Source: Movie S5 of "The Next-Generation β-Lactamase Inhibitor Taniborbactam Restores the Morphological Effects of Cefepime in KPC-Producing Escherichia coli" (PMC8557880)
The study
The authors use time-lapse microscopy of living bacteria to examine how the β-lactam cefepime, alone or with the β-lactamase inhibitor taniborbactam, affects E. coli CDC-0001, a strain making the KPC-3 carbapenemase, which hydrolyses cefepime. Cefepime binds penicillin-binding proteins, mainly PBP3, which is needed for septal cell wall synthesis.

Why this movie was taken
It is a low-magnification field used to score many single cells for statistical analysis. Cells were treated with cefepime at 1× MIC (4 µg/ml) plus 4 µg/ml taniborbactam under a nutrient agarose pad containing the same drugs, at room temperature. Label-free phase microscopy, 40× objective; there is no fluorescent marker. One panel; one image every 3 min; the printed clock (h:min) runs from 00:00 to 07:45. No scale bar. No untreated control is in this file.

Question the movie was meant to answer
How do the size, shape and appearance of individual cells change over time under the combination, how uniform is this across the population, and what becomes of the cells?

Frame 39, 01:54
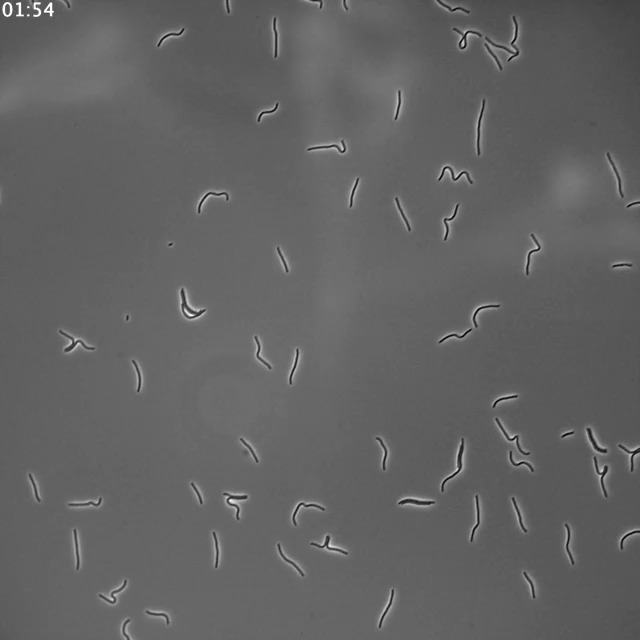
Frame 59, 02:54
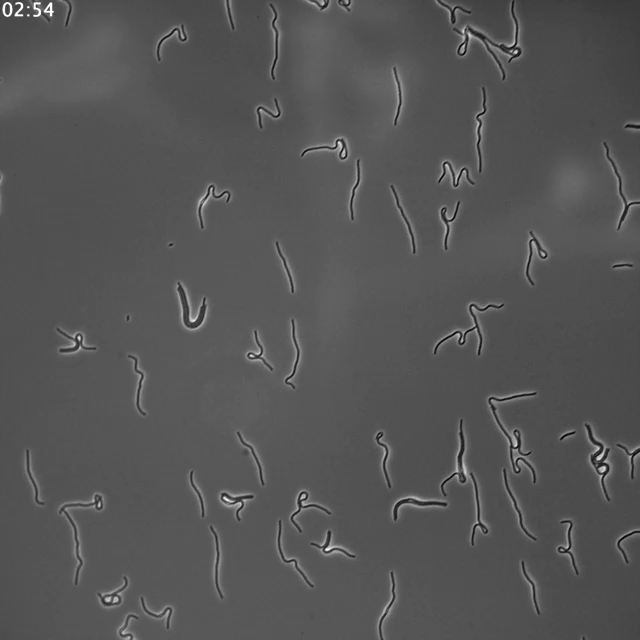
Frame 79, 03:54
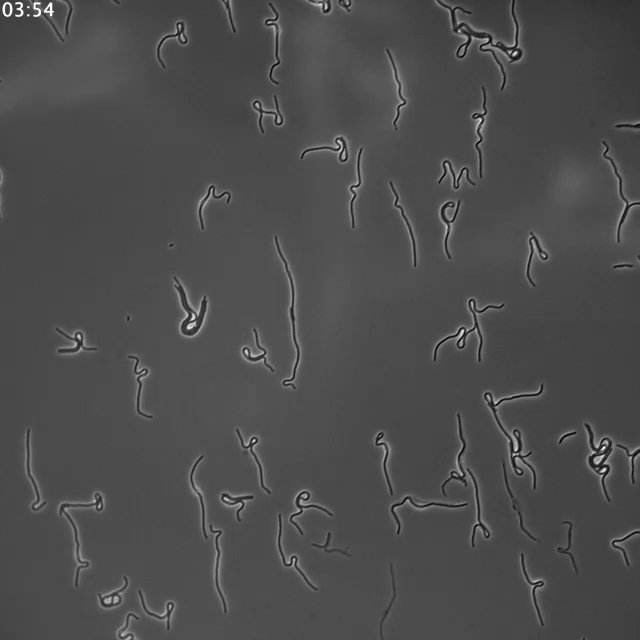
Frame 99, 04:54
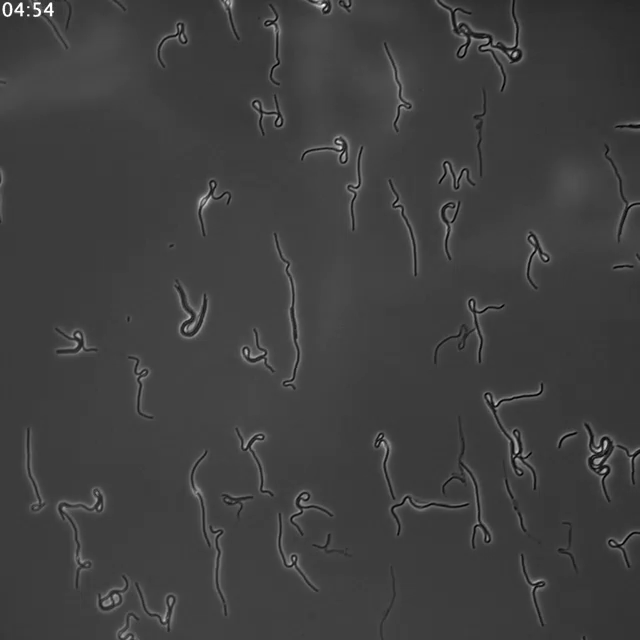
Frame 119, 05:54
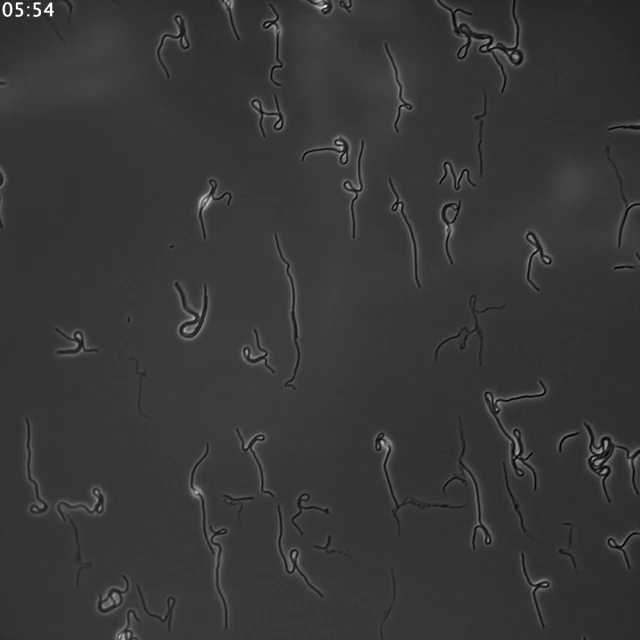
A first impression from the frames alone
The buckling kink predicts where the filament later fails. In the close-up filament, a mid-length kink forms by about 03:06-03:30, and the frayed thickening left after it pales (03:42-03:45) lies at the same place. The upper-right filament kinks by about 02:39 and keeps a thickened patch at the kink as a ghost at 04:24. A third carries a phase-bright spot at its kink at 05:54 and is pale at 05:57. My inference is that growth-driven buckling and a weakened blocked division site act at one location: either soft unfinished septal zones buckle first, or bending stress breaks wall already weakened by drug. If so, pad friction contributes to killing, and lysis in liquid could differ. Many kinked filaments stay dense, so a kink is at most a risk site.

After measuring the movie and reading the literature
Filaments often burst at bright gaps, not kinks
Drug-treated E. coli filaments buckle and later burst at one spot, but only 1 of 8 mapped bursts sat on a sharp kink, whereas 3 of those 8, plus 3 filaments picked from the paper's other movies, burst at a bright gap that had been visible for about an hour or more.

The claim that a kink predicts where a filament fails is not supported: 1 of 8 mapped lesions lay on a sharp kink. The decisive tests, preventing bending and labelling division sites, cannot be run on these movies.

Cefepime with taniborbactam stops these E. coli from dividing while they grow, so they become long filaments that buckle under the agarose pad. From about 03:00 some suddenly pale, which is lysis. The three events the reader named are real, but the patch is not the kink. In the upper-right cell it lies on the limb below the loop. The lower-left cell has no sharp bend, only a bright gap on a gentle curve.

I scanned for sudden paling, kept eight filaments whose lesion could be placed, and compared the lesion with the rest of its own outline. Lesions were no more bent than average (mean percentile 0.39, p = 0.86). A weak closeness to the sharpest bend (16 vs 23 px, p = 0.12) leans the other way, and a first tracing, rejected because it invented kinks at gaps, leaned further. My retrace could err oppositely in three cells; dropping them leaves bending at chance (0.47). The test would probably miss a link confined to a minority of cells (34% power at 30% of cells).

What did precede failure, in 3 of 8 (D, Q, R), was a phase-bright gap visible about one to two hours earlier. The matching statistic (percentile 0.71, p = 0.02) depends on those three and disappears without them. Four lesions had no clear earlier gap; B had a brief one. In other movies, three filaments chosen because they showed a gap burst at it: S1 at 2x and 4x MIC, and S2 with cefepime alone. The S2 filament is most telling: its tight folds sit in one stretch, its gap and burst in another. Gaps are not a death sentence; at least two persist in filaments that stay dense.

The paper already reports midcell bulging, weakness at the initiated division site, and voids lasting about 12 minutes. Fig 3B shows this same field, with the reader's close-up filament as the marked void cell. The two lysis papers I opened describe bulging then lysis; the passages read do not map bends.

Seen: where and when these filaments pale. Inferred: that gaps are blocked division sites and buckling a bystander. Left as new, modestly: kinks and burst sites can be separate, and some gaps persist about an hour or more before becoming the burst site. The text says 16 ug/ml cefepime alone caused no lysis; Movie S2 shows at least one.

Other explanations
1. Bending stress breaks the wall (the reader's reading), about 8%. For: N, 1 of 8; B and H within 6 px of some bend. Against: turning at lesions is at chance with or without the disputed contours; 0 of 3 elsewhere; many looped filaments stay dense at 07:45. Bend-prevention tests cannot be run here.
2. Soft septal zones buckle first and fail close by, about 15%. For: distance to the sharpest bend 16 vs 23 px (p = 0.12); Q's gap lies on the limb beside its loop. Against: R, D and the S2 filament gap away from sharp bends. A shared mid-filament preference could give the same tendency. Power is low if only a minority behave so (34% at 30% of cells).
3. Optical artefact, about 7%. For: halo at overlaps gives false bright peaks (N, H). Against: lesions appear within one or two 3-min steps, persist in ghosts, and B is confirmed in the larger S1 view. The gap itself could be local lifting of the filament rather than a wall change; that is untested.

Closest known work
PMC8557880 (source, opened; nearest): lysis at weak division sites, with transient voids. Left as new: lesions do not track kinks here, and some gaps persist about 1-2 h and become the burst site.
PMC8372035 (opened, passages): cephalexin filaments bulge, swell and lyse on pads (463 control cells); the model treats stretching, not bending, energy as the main strain. The passages do not test filament bends.
PMC7082316 (opened, passages): filaments on cephalexin pads bulge and lyse; mutants bulge at mid-point. No bend mapping in the passages.
Abstract openings only: PMC3879274 (bending of filamentous E. coli by flow), PMC9111525 (Tol-Pal and lysis), PMC10333910 (lysis rises with filamentation).
PMC3528698 and PMC2799702 were not available and are unused, so older work may already cover this.

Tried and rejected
- First tracing went the other way: turning percentile 0.63 (p = 0.10), nearest kink 8.8 vs 16.0 px (p = 0.07). Its overlay shows the path doubling back at the gaps in Q and R, making false 178 degree kinks; rejected. The retrace bridged gaps by hand, an opposite bias, hence the check without D, Q, R.
- My earlier statement that Q's gap brightened for one to two hours: cut to about 1 h after viewing closer frames.
- S1 1x as a replicate: same field.
- A and E: two filaments side by side.
- F, G, J, M, O, P, S, T: lesion absent, multiple or ambiguous, so the 8 mapped cells are a selected subset of roughly 15-20 paling events.
- Not run: kinked-versus-straight survival count (almost every filament is bent by f76 and clusters touch), kink position mapped in earlier frames, blinded marking, a rate of gaps that never burst.
- Searches for buckling setting the lysis site: none found.

